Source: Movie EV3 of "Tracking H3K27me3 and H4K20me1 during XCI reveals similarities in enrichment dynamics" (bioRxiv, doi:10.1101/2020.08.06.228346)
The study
The authors follow X chromosome inactivation in mouse embryonic stem cells, using live imaging of Xist RNA and of histone marks, together with allele-specific ChIP-seq. Histone marks are seen with mintbodies, which are intracellular antibody fragments fused to a fluorescent protein.

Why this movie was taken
It follows Xist RNA and the histone mark H4K20me1 together in living cells. The cells are female hybrid TX-Xist-EGFP mouse embryonic stem cells in which doxycycline induces the endogenous Xist gene on one X chromosome. That Xist copy carries Bgl stem loops, which are bound by BglG-EGFP, a reporter with a nuclear localisation signal. The H4K20me1 mintbody is fused to mCherry. Left panel: merge (BglG/Xist green, mintbody red); middle: BglG (Xist) in grey; right: mintbody (H4K20me1) in grey. Maximum intensity projections, one frame every 15 min, clock from 0.00 to 6.00 hrs. The legend says imaging began about 1 h after doxycycline; the methods say doxycycline was added 5 min before. Scale bar 10 µm.

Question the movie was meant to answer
How do the Xist RNA and H4K20me1 signals behave over time in individual nuclei after doxycycline, and how do they relate in place and timing?

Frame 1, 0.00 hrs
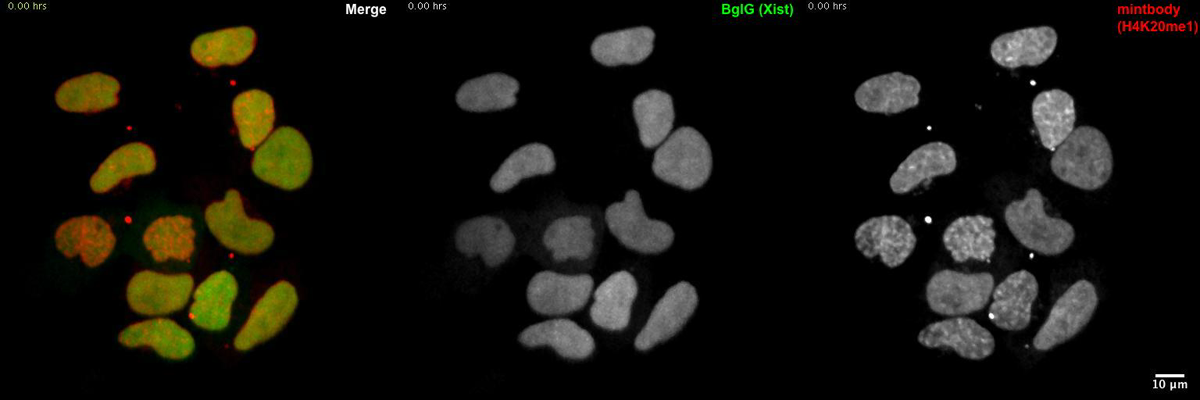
These female mouse embryonic stem cells are being pushed to start X inactivation from one chosen X chromosome. Doxycycline switches on its endogenous Xist gene, and Xist RNA normally spreads in cis over that chromosome, recruiting silencing and chromatin-modifying factors. BglG-EGFP binds the RNA's stem loops, so accumulating Xist should appear as a local cloud above free reporter. The mintbody binds H4K20me1, a mark deposited by SET8 (PR-Set7) and known to become enriched on the inactive X. The experiment asks whether, when and where this enrichment follows Xist.

At the start, no nucleus has a distinct Xist cloud: BglG fills the nuclei almost evenly, as expected for unbound reporter held there by its localisation signal. Any early transcripts are below detection. The mintbody likewise shows no single chromosome-sized territory, only diffuse signal with scattered small foci, so this is the genome-wide baseline.

That baseline differs between cells. Four nuclei carry granular mintbody: two neighbours with dim BglG and a faint BglG haze in the cytoplasm between them, plus the notched and lowest nuclei. H4K20me1 peaks around G2/M and falls in the next G1 (PMC11227479), so the dim pair is probably just entering or leaving mitosis, and the other two may be in a nearby phase. The bright extranuclear mintbody dots are probably aggregates rather than chromatin.

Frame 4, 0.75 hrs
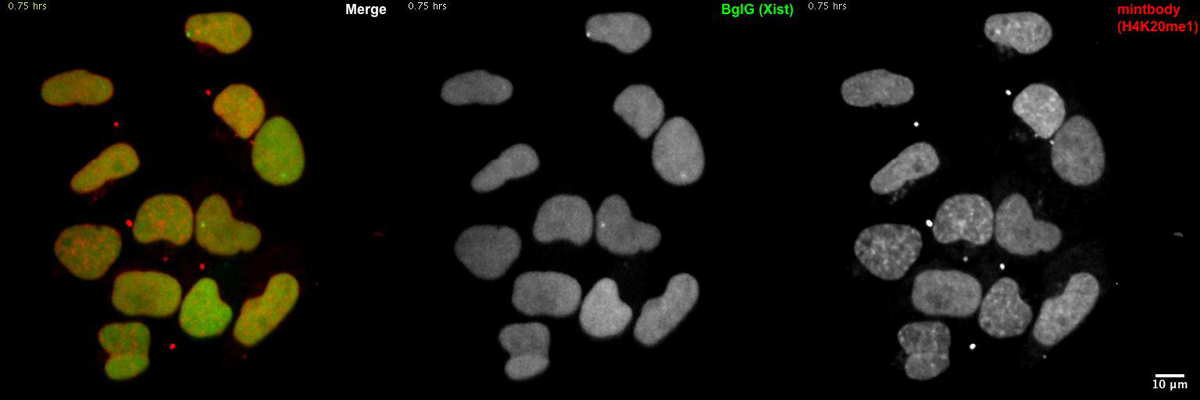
Xist induction is becoming visible, but only in some cells. In the bent nucleus, beside the dim granular pair, a single compact BglG focus appears by 0.25 hrs and persists. The large oval nucleus also gains a focus near its edge, and the top nucleus shows one at its tip by 0.75 hrs, when the flat nucleus has a barely detectable spot at one end. Each is probably newly made Xist gathering at or near its gene. The foci are far smaller than a chromosome territory, so spreading along the X is not yet evident. The remaining nuclei show no clear focus, perhaps because the promoter responds at different times or because RNA is still too scarce to stand out from free reporter.

The mintbody shows no clear territory at these foci, so detectable Xist precedes any convincing local H4K20me1 gain.

The two dim granular nuclei swell by roughly a quarter and round out, their mintbody signal falls by about 15%, and nuclear BglG recovers as its cytoplasmic haze fades. This favours mitotic exit over entry: they are probably sisters re-importing reporter in early G1. The opposite trend starts in the elongated mintbody-rich nucleus opposite the notched one, where H4K20me1 signal begins to climb.

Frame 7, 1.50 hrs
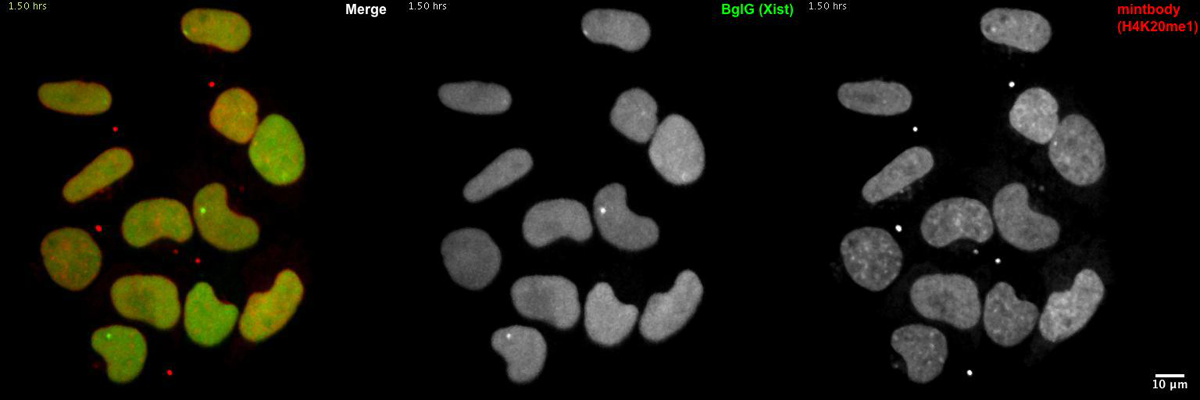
Xist is accumulating unevenly from cell to cell. In the bent nucleus, the BglG focus stays faint through 1.25 hrs and then brightens sharply by 1.50 hrs, probably because more RNA is being made and retained near its gene. The lowest nucleus shows its first clear focus at 1.50 hrs, so another cell has crossed the detection threshold.

Elsewhere the signal is unstable. The large oval nucleus loses its focus at 1.00 hrs, regains it at 1.25 hrs and then shows only a weak patch, while its smaller neighbour has a clear focus at 1.25 hrs that is faint by 1.50 hrs. Bursts of transcription or RNA turnover could explain this, but so could sparse sampling in depth. The top nucleus keeps its focus at its tip, and none has yet widened into a chromosome-sized cloud.

The mintbody still gains nothing at the newly fired locus of the lowest nucleus or the neighbour. Only the bent nucleus, the first to hold Xist, shows a slight local excess, about 1.2 times other chromatin at the same depth from its edge. This may be the first H4K20me1 gain or an already rich patch. H4K20me1 texture smooths in the lowest and notched nuclei, and the probable sisters keep losing mintbody signal, consistent with G1.

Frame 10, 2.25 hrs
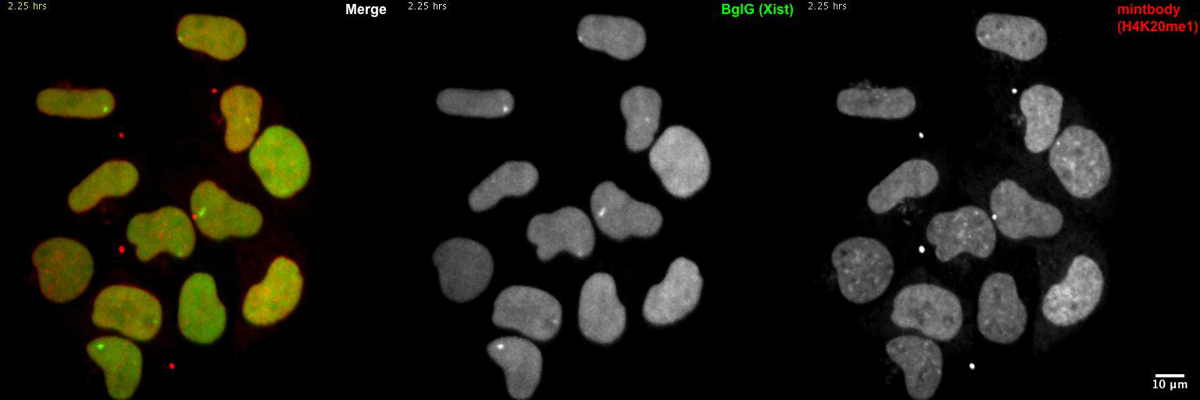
Xist induction is reaching more cells, and weak H4K20me1 gains may be starting where it sits. The flat nucleus's BglG focus at one end becomes clear at 1.75 hrs and brightens steadily, and the kidney-shaped nucleus beside the bent one shows one at its edge throughout that time. The large oval nucleus's neighbour recovers its focus and holds it, so this cell's earlier signal was probably real but weak transcription. Another nucleus above the lowest one shows only a faint spot at 2.25 hrs. The large oval nucleus, by contrast, now lacks a clear focus, so cells remain unsynchronised.

In the bent nucleus, the round focus becomes a short rod, roughly 3 µm long, by 2.00 hrs and stays elongated. This may be Xist beginning to spread along nearby chromatin; rotation or replicated sister loci could also explain it. It is still not a chromosome-wide cloud.

No mintbody territory stands out by eye. At 2.25 hrs, though, mintbody at the foci of the bent, flat, top, lowest and neighbour nuclei is about 1.1–1.2 times that of other chromatin at the same depth, whereas the kidney-shaped nucleus shows no clear excess. The bright dot at the bent nucleus's edge lies beside Xist and is probably a passing cytoplasmic aggregate. Across the large oval and mintbody-rich nuclei, H4K20me1 signal keeps climbing.

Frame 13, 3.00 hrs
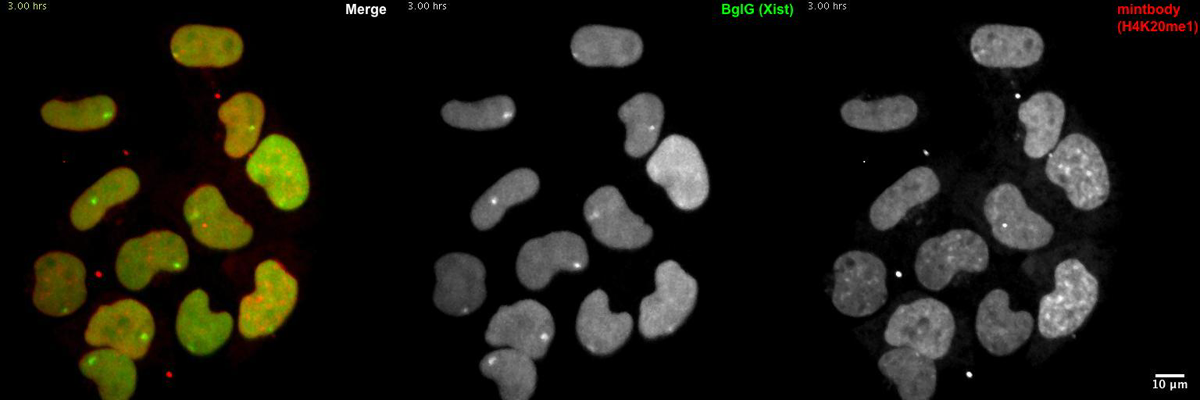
Xist induction has now spread to most cells, and once a locus fires strongly its RNA mostly stays put. The nucleus above the lowest one goes from a faint spot to a bright focus by 2.50 hrs, and the focus is broader by 3.00 hrs. The tilted elongated nucleus does the same at 2.75 hrs, and the kidney-shaped nucleus's focus strengthens. The notched nucleus gains a weak spot at its edge from 2.50 hrs, and the dim leftmost nucleus its first weak focus at 2.75 hrs.

In the bent nucleus, the compact rod gives way to a dimmer, patchier signal. Xist may be dispersing from its gene onto nearby chromatin, or transcription may be falling; no chromosome-wide cloud has formed.

H4K20me1 separates old from new loci. The bent, flat and kidney-shaped nuclei, where Xist has persisted for over an hour, show about 1.2–1.3 times more mintbody at the focus than other chromatin at the same depth. The equally bright new foci in the tilted nucleus and the one above the lowest show no clear excess, so reporter bleed-through is unlikely and the mark probably builds after Xist.

Independently, H4K20me1 becomes brighter and coarser throughout the large oval nucleus and the mintbody-rich nucleus below it, probably cell-cycle accumulation toward G2/M. The intense dot now overlapping the bent nucleus remains separate from Xist.

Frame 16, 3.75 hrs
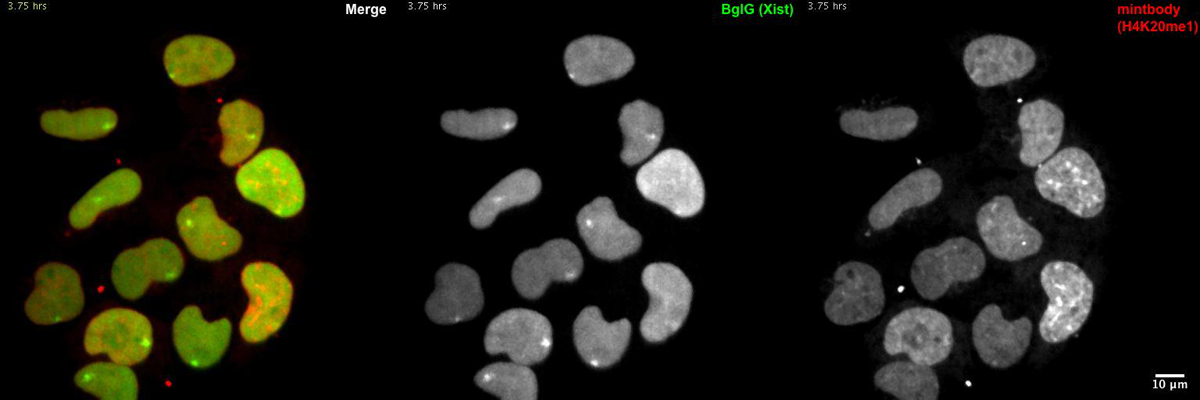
Xist domains are becoming broader in several nuclei, and local H4K20me1 enrichment is now following them. The nucleus above the lowest one builds an irregular focus about 3 µm wide, the flat nucleus and the large oval nucleus's neighbour widen theirs, and the notched nucleus's weak signal brightens into a clear focus at its edge. The kidney-shaped and tilted elongated nuclei go the other way: their compact foci loosen into dimmer patches, consistent with RNA moving onto nearby chromatin while synthesis or retention falls. The bent nucleus's patchy signal tightens again into a bright focus by 3.50 hrs, so patchiness need not mark lasting spread.

At the flat, bent and lowest nuclei and the one above the lowest, mintbody over Xist is about 1.2–1.35 times that of other chromatin at the same depth. In the one above the lowest, the excess appears roughly three-quarters of an hour after its focus became bright. The notched and leftmost nuclei hold bright foci with little consistent excess, so the mark still lags where Xist is newer.

Nucleus-wide H4K20me1 stays high and coarse in the large oval and mintbody-rich nuclei, and begins to rise in the bent one. BglG in the large oval nucleus has also nearly doubled since the start, so part of its rise may be more reporter. The bent nucleus's mintbody dot drifts away from Xist, so the two are unrelated.

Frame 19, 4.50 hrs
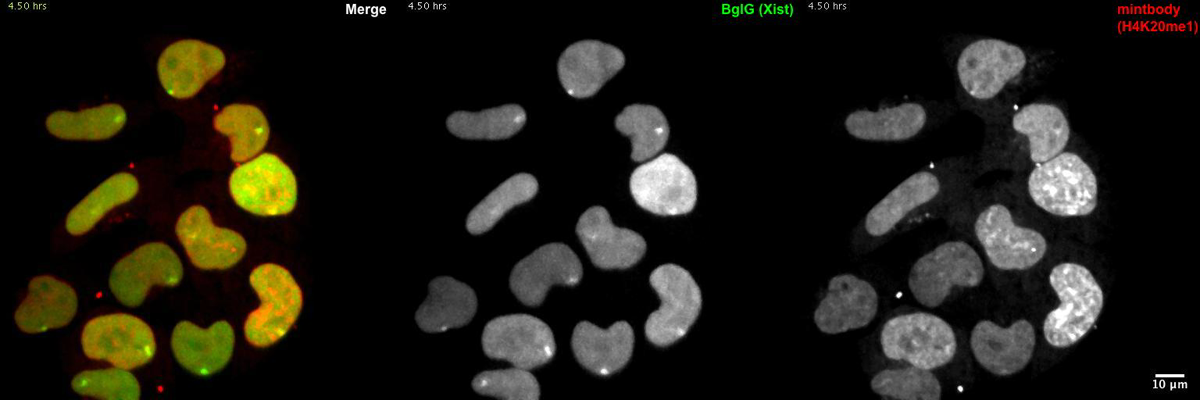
Xist is now detectable in nearly every nucleus, including the two with the most H4K20me1. The large oval nucleus holds a small BglG patch at its lower edge, and the mintbody-rich nucleus below it gains a clear focus at one end by 4.50 hrs. Their high-H4K20me1, probably G2-like state therefore does not prevent Xist accumulation.

RNA organisation still varies between cells. The nucleus above the lowest one draws its bright focus into a rod by 4.25 hrs, while the kidney-shaped nucleus keeps a looser cluster at its edge. These may be small Xist domains on nearby chromatin. The bent nucleus's focus turns patchy, brightens at 4.25 hrs and fades again, and the tilted elongated nucleus ends with only a faint streak, suggesting fluctuating synthesis or retention.

Local H4K20me1 enrichment is now common but modest. In the flat and kidney-shaped nuclei, the one above the lowest and the large oval nucleus's neighbour, mintbody over Xist is about 1.2–1.35 times that of matched chromatin, and the leftmost nucleus joins them. The notched nucleus remains an exception despite its bright focus.

Across the bent nucleus H4K20me1 continues to rise and coarsen, and the nucleus above the lowest one also brightens. Because the bright patches are scattered, cell-cycle accumulation is probably superimposed on any Xist-linked gain.

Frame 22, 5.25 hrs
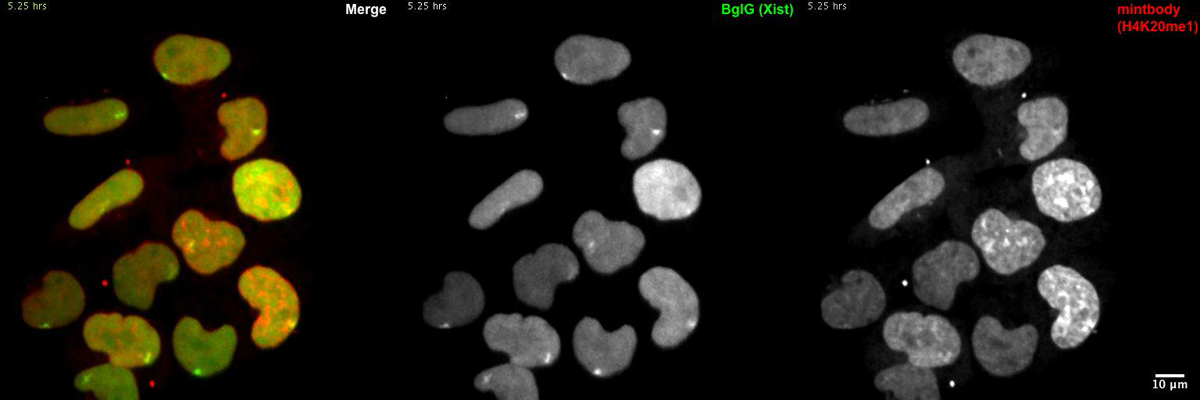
Xist now persists in most cells while H4K20me1 rises on two scales, genome-wide in some nuclei and locally at Xist in many. In the bent nucleus, the faint BglG patch breaks into a speckled cluster at 4.75 hrs, then tightens into a brighter focus by 5.00 hrs as the mintbody coarsens further. High H4K20me1 therefore does not keep Xist low. Mintbody over this Xist is about 1.5 times that of matched chromatin, but similar patches elsewhere in the nucleus mean chromatin coarsening contributes.

The large oval and mintbody-rich nuclei keep their Xist foci amid coarse H4K20me1, which has stopped rising. Both still retain BglG, so their envelopes are intact, consistent with G2 rather than mitosis.

The kidney-shaped nucleus's Xist stretches into a streak along the edge by 4.75 hrs and covers about 5 µm by 5.25 hrs, dimmer but broader. Short-range spread over nearby chromatin would explain this better than RNA loss alone, especially as free BglG in this nucleus is also falling. The flat nucleus holds a lobed patch.

Mintbody is raised over Xist in the kidney-shaped, flat and lowest nuclei, the one above the lowest and the large oval nucleus's neighbour, by about 1.2–1.4 times. The smoother chromatin of several makes this more convincing than in the bent nucleus. The notched nucleus's compact focus still has almost none.

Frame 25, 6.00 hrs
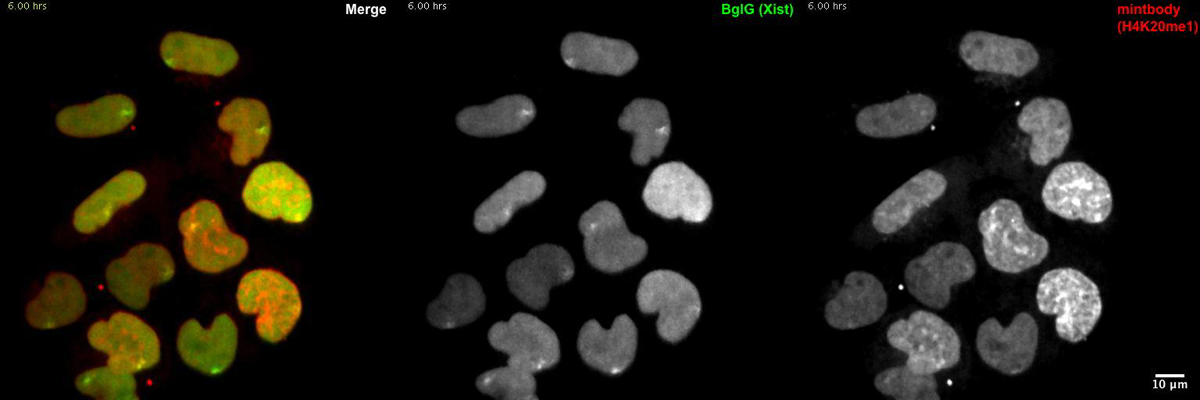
Xist is still being made or retained unevenly at the end of the movie, and modest local H4K20me1 enrichment now marks most Xist sites. The tilted elongated nucleus regains a patch only at 6.00 hrs, while the mintbody-rich nucleus's focus fades from 5.75 hrs and is barely distinct at the end. The kidney-shaped nucleus's Xist brightens at 5.50 hrs and then loosens into a dim patch, partly because reporter throughout that nucleus is declining. Changing transcription, compaction or depth could explain these swings.

Mintbody over Xist is about 1.3–1.4 times that of matched chromatin in the flat, kidney-shaped, leftmost and large oval nuclei, and up to 1.5 times in the one above the lowest. In the flat and leftmost nuclei the surrounding chromatin is smooth, so the overlap is hard to ascribe to chance. In the bent nucleus it reaches 1.8 times, but coarse patches without Xist are also bright. The notched nucleus's strong focus shows only a slight gain, so Xist abundance alone does not set the mark. Denser chromatin at the X could contribute.

The large oval, mintbody-rich and bent nuclei, with the most H4K20me1, retain BglG and intact outlines, so none enters mitosis. Over six hours, Xist appears first and local H4K20me1 follows, typically about an hour later, while larger nucleus-wide changes probably track the cell cycle.

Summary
Doxycycline induces Xist from one X chromosome. BglG-EGFP binds its stem loops, so local RNA stands out above free nuclear reporter, while the mintbody reports H4K20me1 throughout the genome. At 0.00 hrs no nucleus has a distinct Xist focus. Three clearly show one by 0.75 hrs, most by 3.00 hrs and nearly all by 4.50 hrs, so cells respond asynchronously. Foci usually stay in one place but brighten, loosen, elongate or fade. Several broaden two- to six-fold in area into patches about 3–5 µm long, consistent with short-range spread, yet none becomes a clear chromosome-wide cloud by 6.00 hrs.

H4K20me1 changes on two scales. Genome-wide, it falls or smooths in four initially granular nuclei, two of them probably post-mitotic sisters. It climbs from the first hour or so in the mintbody-rich and large oval nuclei, coarsening by 3.00 hrs, and from about 3.25 hrs in the bent nucleus. In other work this mark rises in G2 and falls in G1 (PMC11227479), so cell-cycle control is likely, although BglG also rises strongly in the large oval nucleus. None of the three enters mitosis. Locally, a modest excess builds over Xist.

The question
Xist appears first and H4K20me1 follows at the same place. When a focus becomes detectable, mintbody there equals that of other chromatin at the same depth from the nuclear edge (on average 1.0 times). It is about 1.2 times an hour later and 1.2–1.3 times after two to four hours, while mirror-image sites stay near 1.0 over the same hours. Enrichment becomes sustained about 0.5–2.25 h after the focus, most often near 1 h, and by 5.25 hrs ten of twelve Xist sites are enriched. Equally bright new foci show no excess, so bleed-through is unlikely. The notched nucleus stays nearly unenriched.

The gain is too faint to form an obvious territory by eye. Chromatin density, projection and genome-wide coarsening, especially in the bent nucleus, could add to it. That Xist causes it is not tested here, but Xist induction in other embryonic stem cells does place H4K20me1 on the expressing chromosome (PMC449785). Timing from doxycycline is uncertain because legend and methods disagree by nearly an hour.

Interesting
1. The notched nucleus has one of the brightest Xist foci from 3.50 hrs, yet its mintbody excess stays at or below about 1.1 times. It was among the granular nuclei at the start, so it may be in G1, when SET8 activity is low in other work. Confidence is low, because other probable G1 nuclei do gain the mark. A cell-cycle reporter beside both probes would test it.

2. The bent nucleus's focus is bright at 1.50 hrs, patchy at 3.00, tight at 3.50, faded at 4.50 and tighter again at 5.00, while its local mintbody excess does not fall with it. Xist may be transcribed in bursts, or its RNA may repeatedly compact and loosen, while the mark is more stable. The fluctuation is fairly certain, its cause is not. Faster volumetric imaging with transcription blocked would help separate these.

3. The probable sisters gain Xist about an hour apart (kidney-shaped by 1.75 hrs, leftmost by 2.75 hrs), perhaps still in G1. Induction may thus vary between sisters and not require S phase. Confidence is low because division was not seen. Lineage tracking with a cell-cycle reporter would test both.

